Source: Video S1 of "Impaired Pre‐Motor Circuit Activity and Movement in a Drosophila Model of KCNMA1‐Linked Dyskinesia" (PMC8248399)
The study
The authors made a knock-in fly carrying E366G in the BK potassium channel gene slowpoke (slo), equivalent to the human D434G mutation linked to paroxysmal dyskinesia, and test its effects on neurons, circuits and movement.

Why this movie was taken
To view input from the larval locomotor central pattern generator (CPG) to motoneurons in ex vivo larval brains. The calcium sensor GCaMP6m (brighter when calcium rises) is driven by ok371-Gal4 in motoneurons of the abdominal ventral nerve cord (VNC) and other glutamatergic neurons. Two panels, labelled in the frames: left, control slo loxP/+; right, slo E366G/+, both heterozygous. Fluorescence is in false colour, apparently dark blue (low) through purple to pink/red (high); no colour key is shown. Anterior and posterior are not labelled. No clock or scale bar is visible in the frames supplied; frame interval and playback speed are not given.

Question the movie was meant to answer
What is the pattern of motoneuron calcium activity over space and time in each VNC, and does it differ between the two genotypes?

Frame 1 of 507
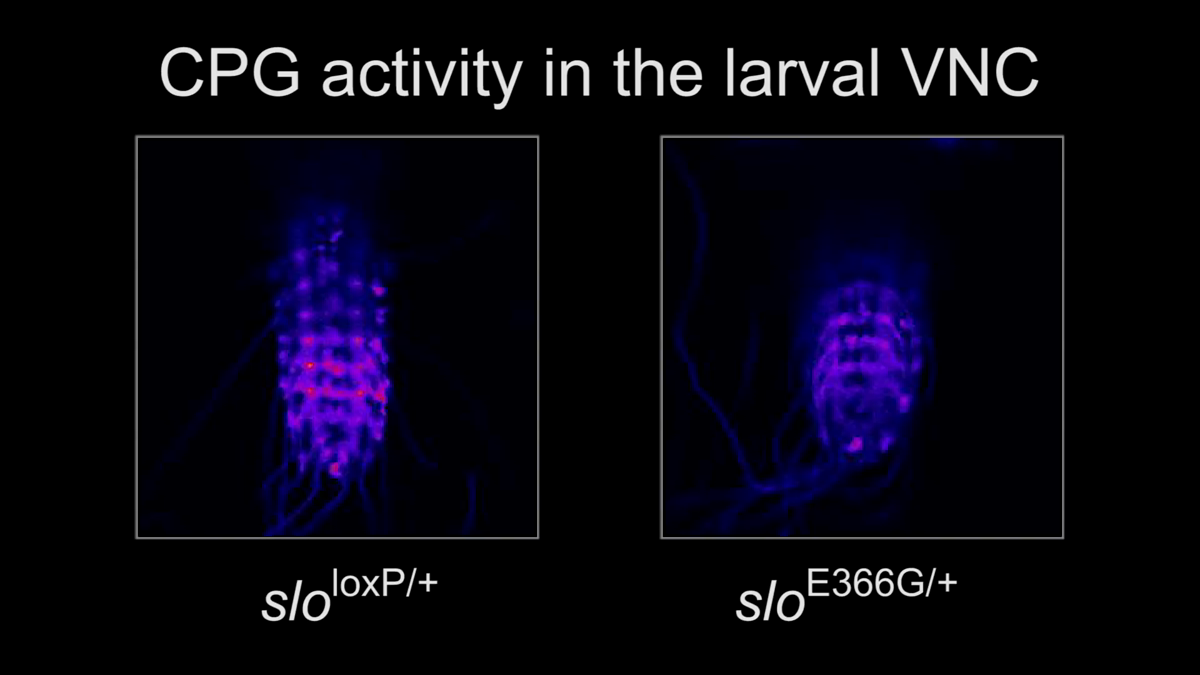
Each panel holds an isolated larval ventral nerve cord, whose motoneurons form a segmental ladder: paired left and right clusters with dendritic neuropil between them, and axons leaving through the nerves. The tapered end from which the nerves trail is probably posterior. In a crawling larva, premotor CPG interneurons excite and inhibit these motoneurons segment by segment. Isolated cords are known to keep producing such waves without sensory feedback, running posterior to anterior for fictive forward crawling and the reverse for backward (PMC4637366). GCaMP6m reports the calcium that enters as motoneurons are driven, while ok371-Gal4 also labels other glutamatergic neurons.

BK channels open with depolarisation and calcium, and their potassium current repolarises the cell. Human D434G increases BK calcium sensitivity, so E366G could alter spiking or transmitter release anywhere in the circuit, changing the rhythm, strength or coordination of the waves.

At this moment, control motoneurons have raised calcium on both sides of the posterior and mid-abdominal segments, with lower calcium anteriorly, consistent with a wave caught in passage. Anterior neuropil is brighter on one side than the other. The E366G/+ cord shows weaker calcium, highest on both sides of the mid-cord segments, plus a bright spot at the tip; its anterior end is out of focus. One frame cannot separate activity from resting calcium, sensor level or focal depth, so neither wave direction nor a genotype effect can be judged yet.

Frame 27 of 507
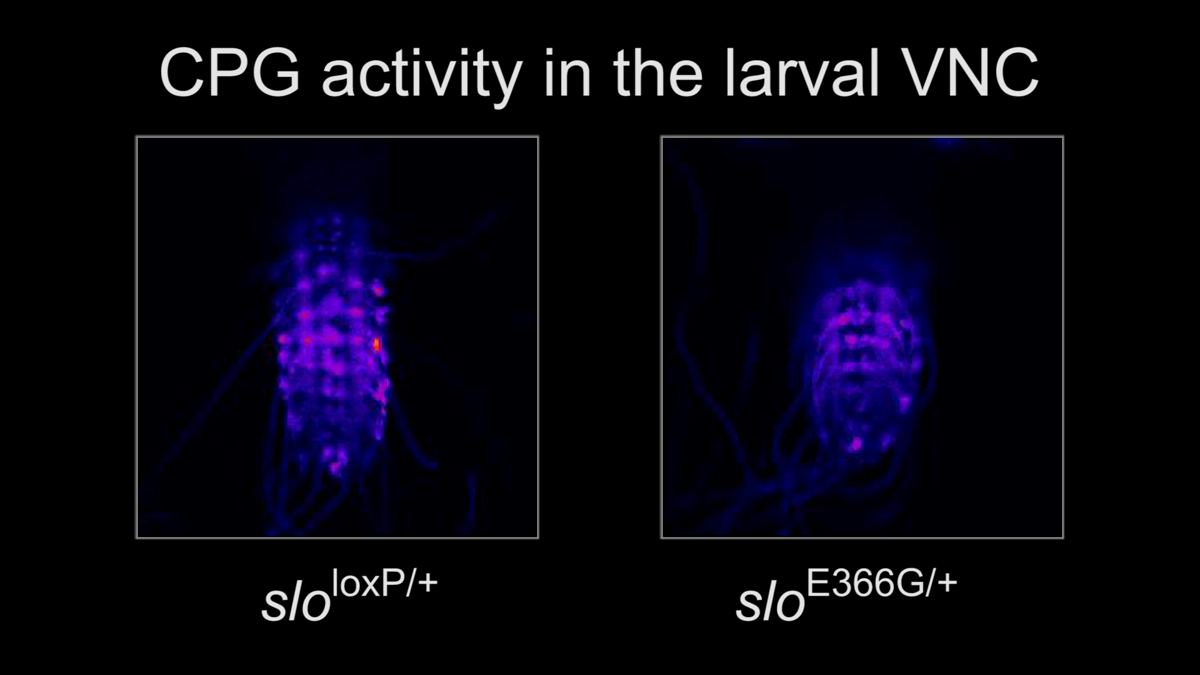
The control cord is running a wave from the nerve-trailing, probably posterior, end toward the anterior, which supports the earlier guess of a wave in passage and fits fictive forward crawling. Posterior segments lose about half their calcium first, regain a little around frame 22, then fall again as the mid-abdominal peak moves forward and more anterior segments gain signal on both sides. That small rebound suggests that drive at the back was briefly renewed. Axons follow: posterior nerves fade as a mid-abdominal nerve peaks and an anterior nerve begins to brighten, so motor output probably shifts too. The premotor CPG is presumably exciting each segment in turn while inhibition and potassium currents, BK perhaps among them, end the bursts behind. The active zone spans several segments, partly because GCaMP6m decays slowly. One lateral cluster on one side becomes much brighter than its partner, perhaps from uneven recruitment or focal depth.

The E366G/+ cord is carrying a wave the same way. Its motoneurons hold high calcium for about 20 frames, then the most posterior segments and their nerves fall steeply while segments nearer the anterior are still climbing to their peak. A shared decay would lower all segments together, so the premotor drive is moving forward here as well.

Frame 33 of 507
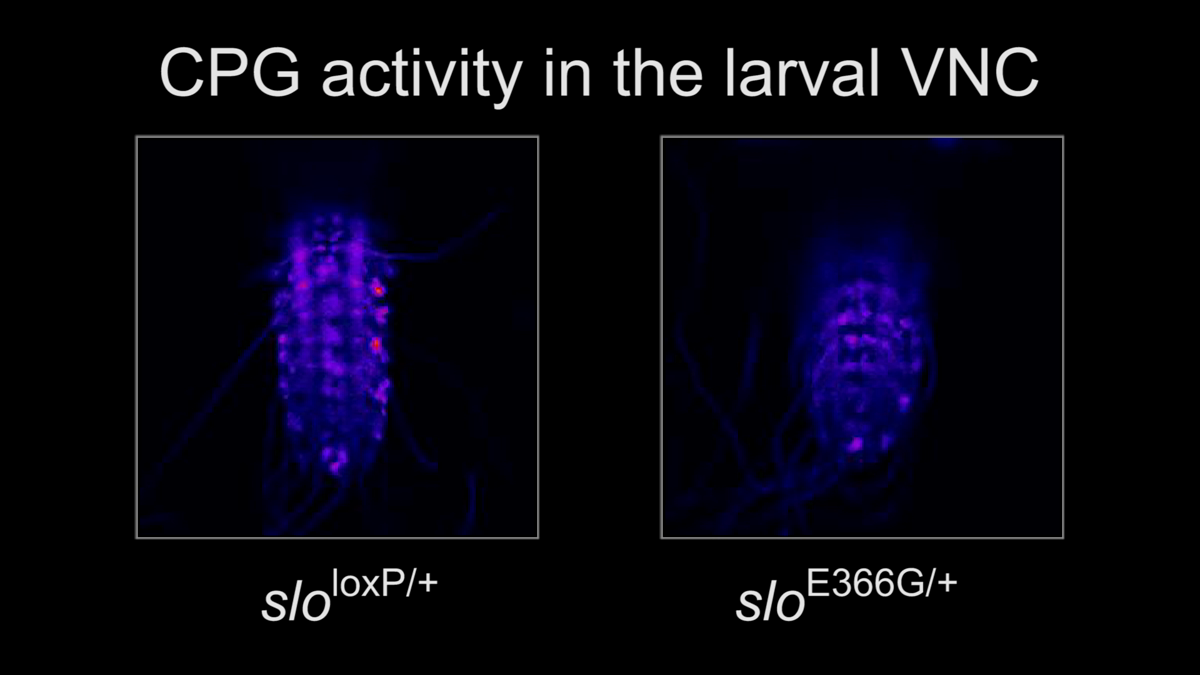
The control wave has reached the most anterior segments in view. Motoneuron neuropil there gains calcium on both sides together, and the anterior nerve brightens with it, while mid-abdominal segments lose signal. Lateral cell bodies repeat this order: the brightest mid-abdominal cluster dims as the one a few segments ahead becomes strongly lit. Segment-to-segment premotor excitation, with bursts ending behind the front, would explain this. Because the neuropil is nearly symmetric but several lateral clusters are brighter on one side, a tilted focal plane now seems likelier than one-sided recruitment. The terminal cluster stays bright as the wave moves away, probably from high resting calcium or sensor level.

The E366G/+ wave also moves on. Its mid-cord motoneurons lose calcium, the most anterior in-focus segments peak near frame 30 and start to fall, and signal rises just ahead of them in segments seen only as haze. Because haze grows while the segments behind it darken, the signal is propagating and not merely decaying; the front is leaving the focal plane, so its anterior segments are blurred but not silent.

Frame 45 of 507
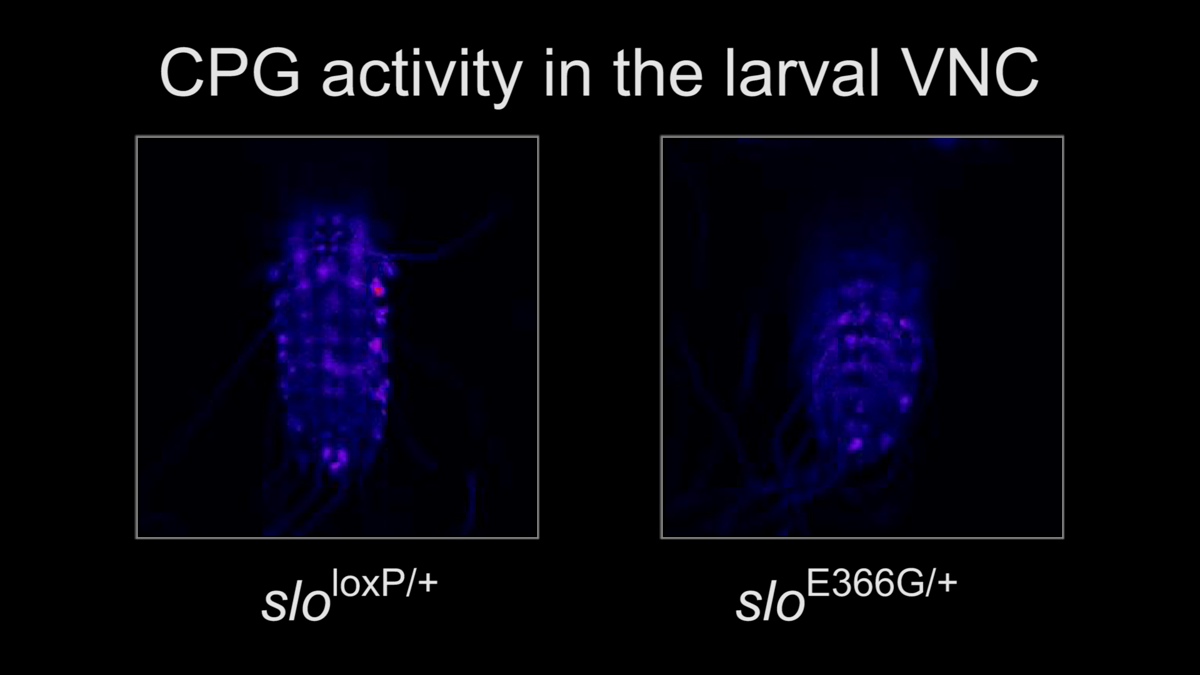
The control wave is ending: motoneuron calcium now falls in the anterior segments it had just reached, on both sides together, and the nerves dim with it. Most of the drop comes early and then slows, as expected if premotor drive has stopped and calcium clearance plus GCaMP6m unbinding set the tail. Lateral cell bodies outlast the neuropil: the anterior lit cluster fades slowly, and small groups beside the anterior nerve roots even gain a little signal, probably because somatic calcium lags dendritic calcium.

One mid-to-posterior segment departs from this decline. Its neuropil holds signal from the midline toward one side while its neighbours darken, which may be local, one-sided activity. No new wave starts there, and the terminal cluster stays bright.

In E366G/+, the anterior haze peaks nearest the in-focus segments first, then further forward by about frame 38, and fades as the rest of the cord has already darkened. This is the end of a complete posterior-to-anterior wave, and it finishes within a few frames of the control one. Several in-focus segments keep modest calcium. Neither cord starts another wave, so rhythm cannot yet be compared.

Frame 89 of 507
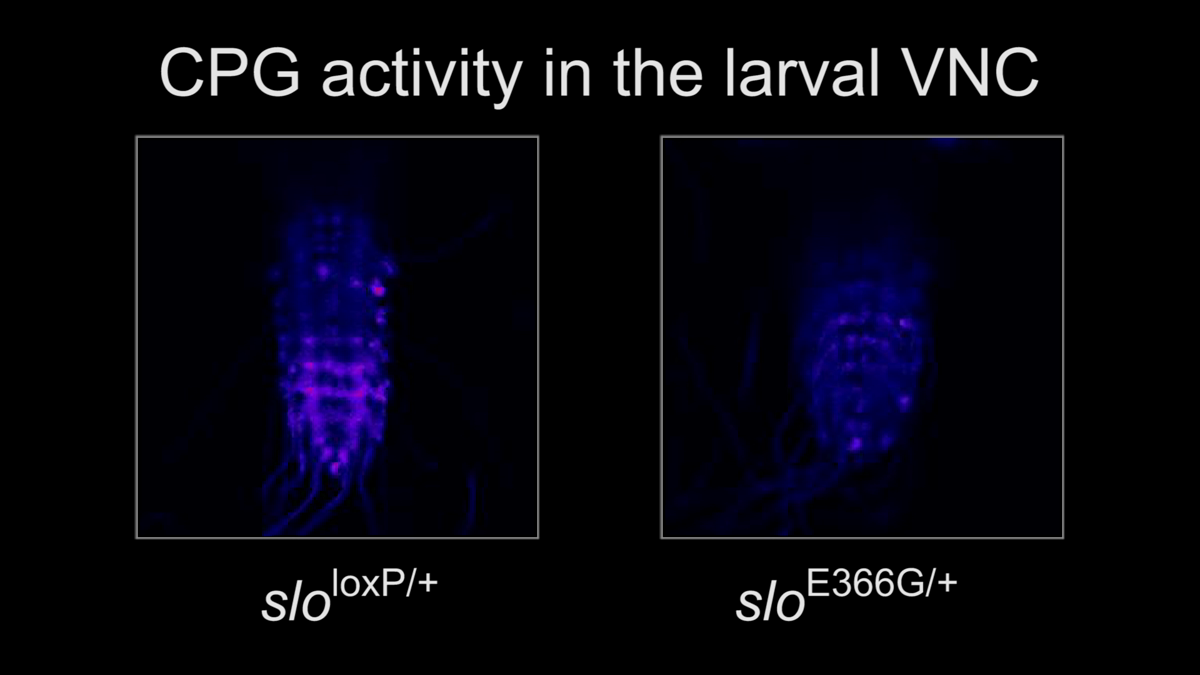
The control cord has started a second wave. After a long quiet phase in which motoneuron calcium only drifted down, the posterior segments switch on within a few frames, in left and right neuropil and across the midline. Their nerves brighten too, so motor output probably leaves with the burst. This posterior start fits another fictive forward cycle, though the front has not yet been seen to move forward. The abrupt onset suggests that recurrent CPG excitation recruited several segments almost together once inhibition or a slow afterpotential wore off; other isolated cords also begin forward waves with near-synchronous posterior activity (PMC12088524). Anterior neuropil and its nerve lose their residual calcium as the burst begins, perhaps because the CPG inhibits segments ahead of the front.

The one-sided segment faded slowly beforehand, so it was more likely lingering calcium than new local activity.

E366G/+ motoneurons dim gradually after their own wave and start no posterior burst, so this cord rests longer than the control. Its CPG may start waves less often, but one interval in one cord cannot establish that.

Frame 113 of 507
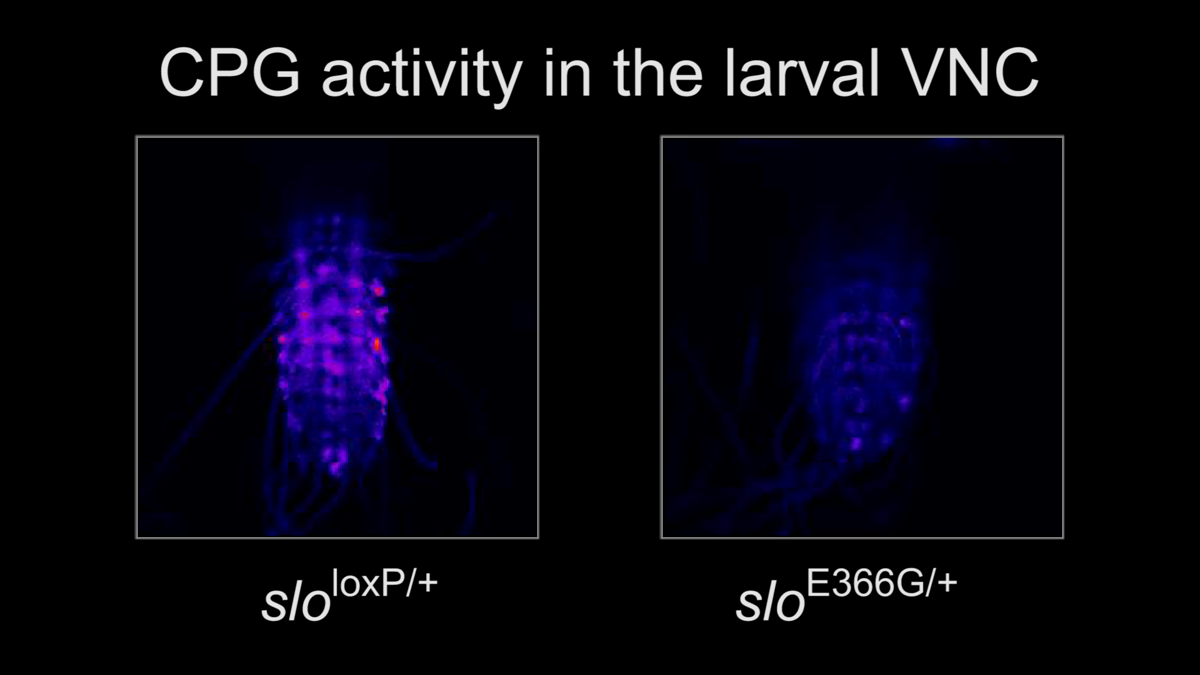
The control motoneurons carry the second burst forward, confirming another posterior-to-anterior wave, the pattern of fictive forward crawling. Calcium first climbs further in the posterior and mid-abdominal segments, then the peak shifts anteriorly while the most posterior neuropil darkens. The nerves follow the same order: posterior ones dim, mid-abdominal ones brighten on both sides, and an anterior nerve lights last. Both sides advance together, so the left and right premotor circuits are probably coupled across the midline.

One mid-abdominal lateral cluster keeps brightening after its segment's neuropil has begun to dim, supporting the idea that somatic calcium lags dendritic calcium. The peak passes the mid-abdominal segments about 85 frames after the first wave did, a first estimate of the control cycle.

E366G/+ motoneurons pass through this whole wave with only slight further dimming, and their nerves show no sequence. Having carried one wave beside the control's first, this cord now skips a cycle, whether from altered BK function, a quiet spell or a poorer preparation.

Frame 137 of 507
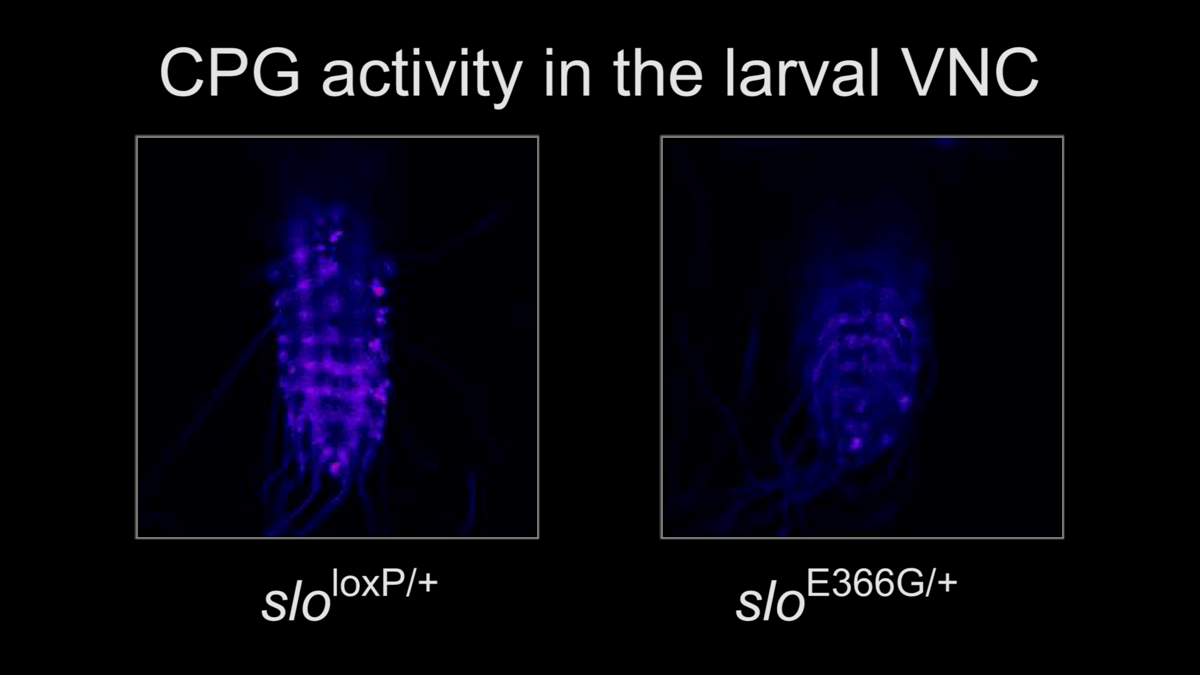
The control cord finishes its second wave and soon launches a third. Motoneuron calcium first peaks anteriorly on both sides, with the anterior nerve bright, then falls. The anterior neuropil on one side then brightens again, along with a few cells near the midline, while the opposite side keeps dimming. Because the two sides diverge over time, a tilted focal plane cannot explain this. In other isolated larval cords, such one-sided anterior activity is read as a fictive head sweep (PMC12088524), so the left and right circuits can probably uncouple between waves.

As that activity fades, the posterior segments and their nerves switch on abruptly on both sides. This onset follows the previous one by roughly 50 frames, so my 85-frame cycle was not a fixed period.

E366G/+ motoneurons gain a little calcium in several mid-cord segments nearly together, and their nerves brighten slightly, without a travelling front. This suggests that weak drive is returning after the long rest, though the rise is small.

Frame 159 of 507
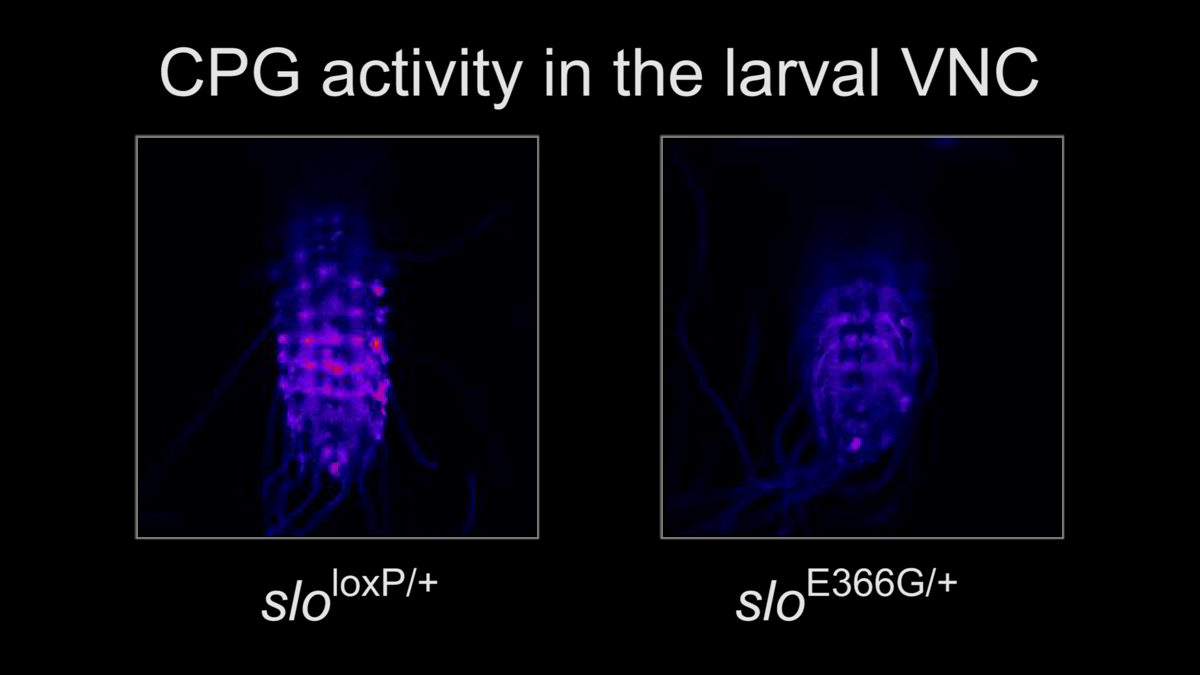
The E366G/+ cord now starts its second burst. Motoneuron calcium rises slowly at first and then more steeply, in the neuropil of many segments on both sides. Several nerves brighten too, including a long one that had become barely visible, so the rise reaches motor axons and is unlikely to be a focal change alone. Posterior and mid-cord segments rise together, which need not mean faulty sequencing: the control bursts also begin in several posterior and mid-abdominal segments at once. The difference lies in speed, since the control burst nears its peak within about a dozen frames while this one builds over more than twenty. Altered BK function might slow the build-up of CPG excitation, though preparation health could too. No front has moved forward yet.

In control, the third burst climbs quickly in posterior and mid-abdominal segments, then the posterior neuropil loses nearly half its calcium while a mid-abdominal nerve brightens and a more anterior lateral cluster becomes strongly lit. Premotor drive is again moving forward, but the anterior neuropil gains only modestly and levels off, and posterior calcium has begun to climb again by the end, so this wave is stalling before completion.

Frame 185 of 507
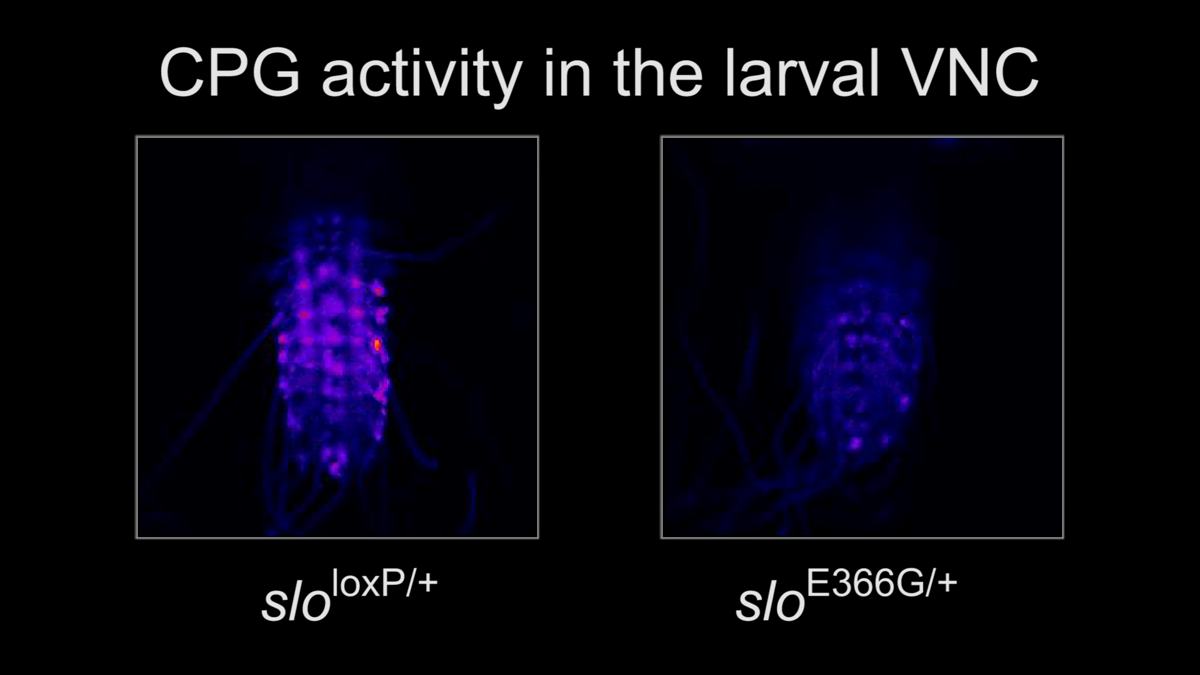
The control cord's third wave restarts before moving on. Posterior motoneurons, which had lost about half their calcium, regain nearly all of it by frame 172 while mid-abdominal segments stay high, so premotor drive at the back was renewed. Then the posterior neuropil darkens and, within a few frames, the anterior neuropil brightens on both sides along with mid-abdominal and anterior nerves. The wave therefore paused without failing, perhaps until excitation overcame inhibition ahead. The brightest lateral cluster again intensifies as its neuropil dims, as expected of lagging somatic calcium.

The E366G/+ burst becomes a second full forward wave. Posterior and mid-cord motoneurons and their nerves peak near frame 164, then the peak moves forward through the in-focus segments by frame 171 and on through the anterior haze until about frame 178, while the posterior segments darken. Each segment follows its neighbour by roughly two frames, much as in the control's second wave, so segmental delays are not visibly compressed. As far as the colour scale can tell, mid-cord signal roughly doubles here, against a three- to fourfold rise in control. The circuit can thus sequence motoneurons normally once a burst is strong enough; the calcium then drops below its level at the interval's start.

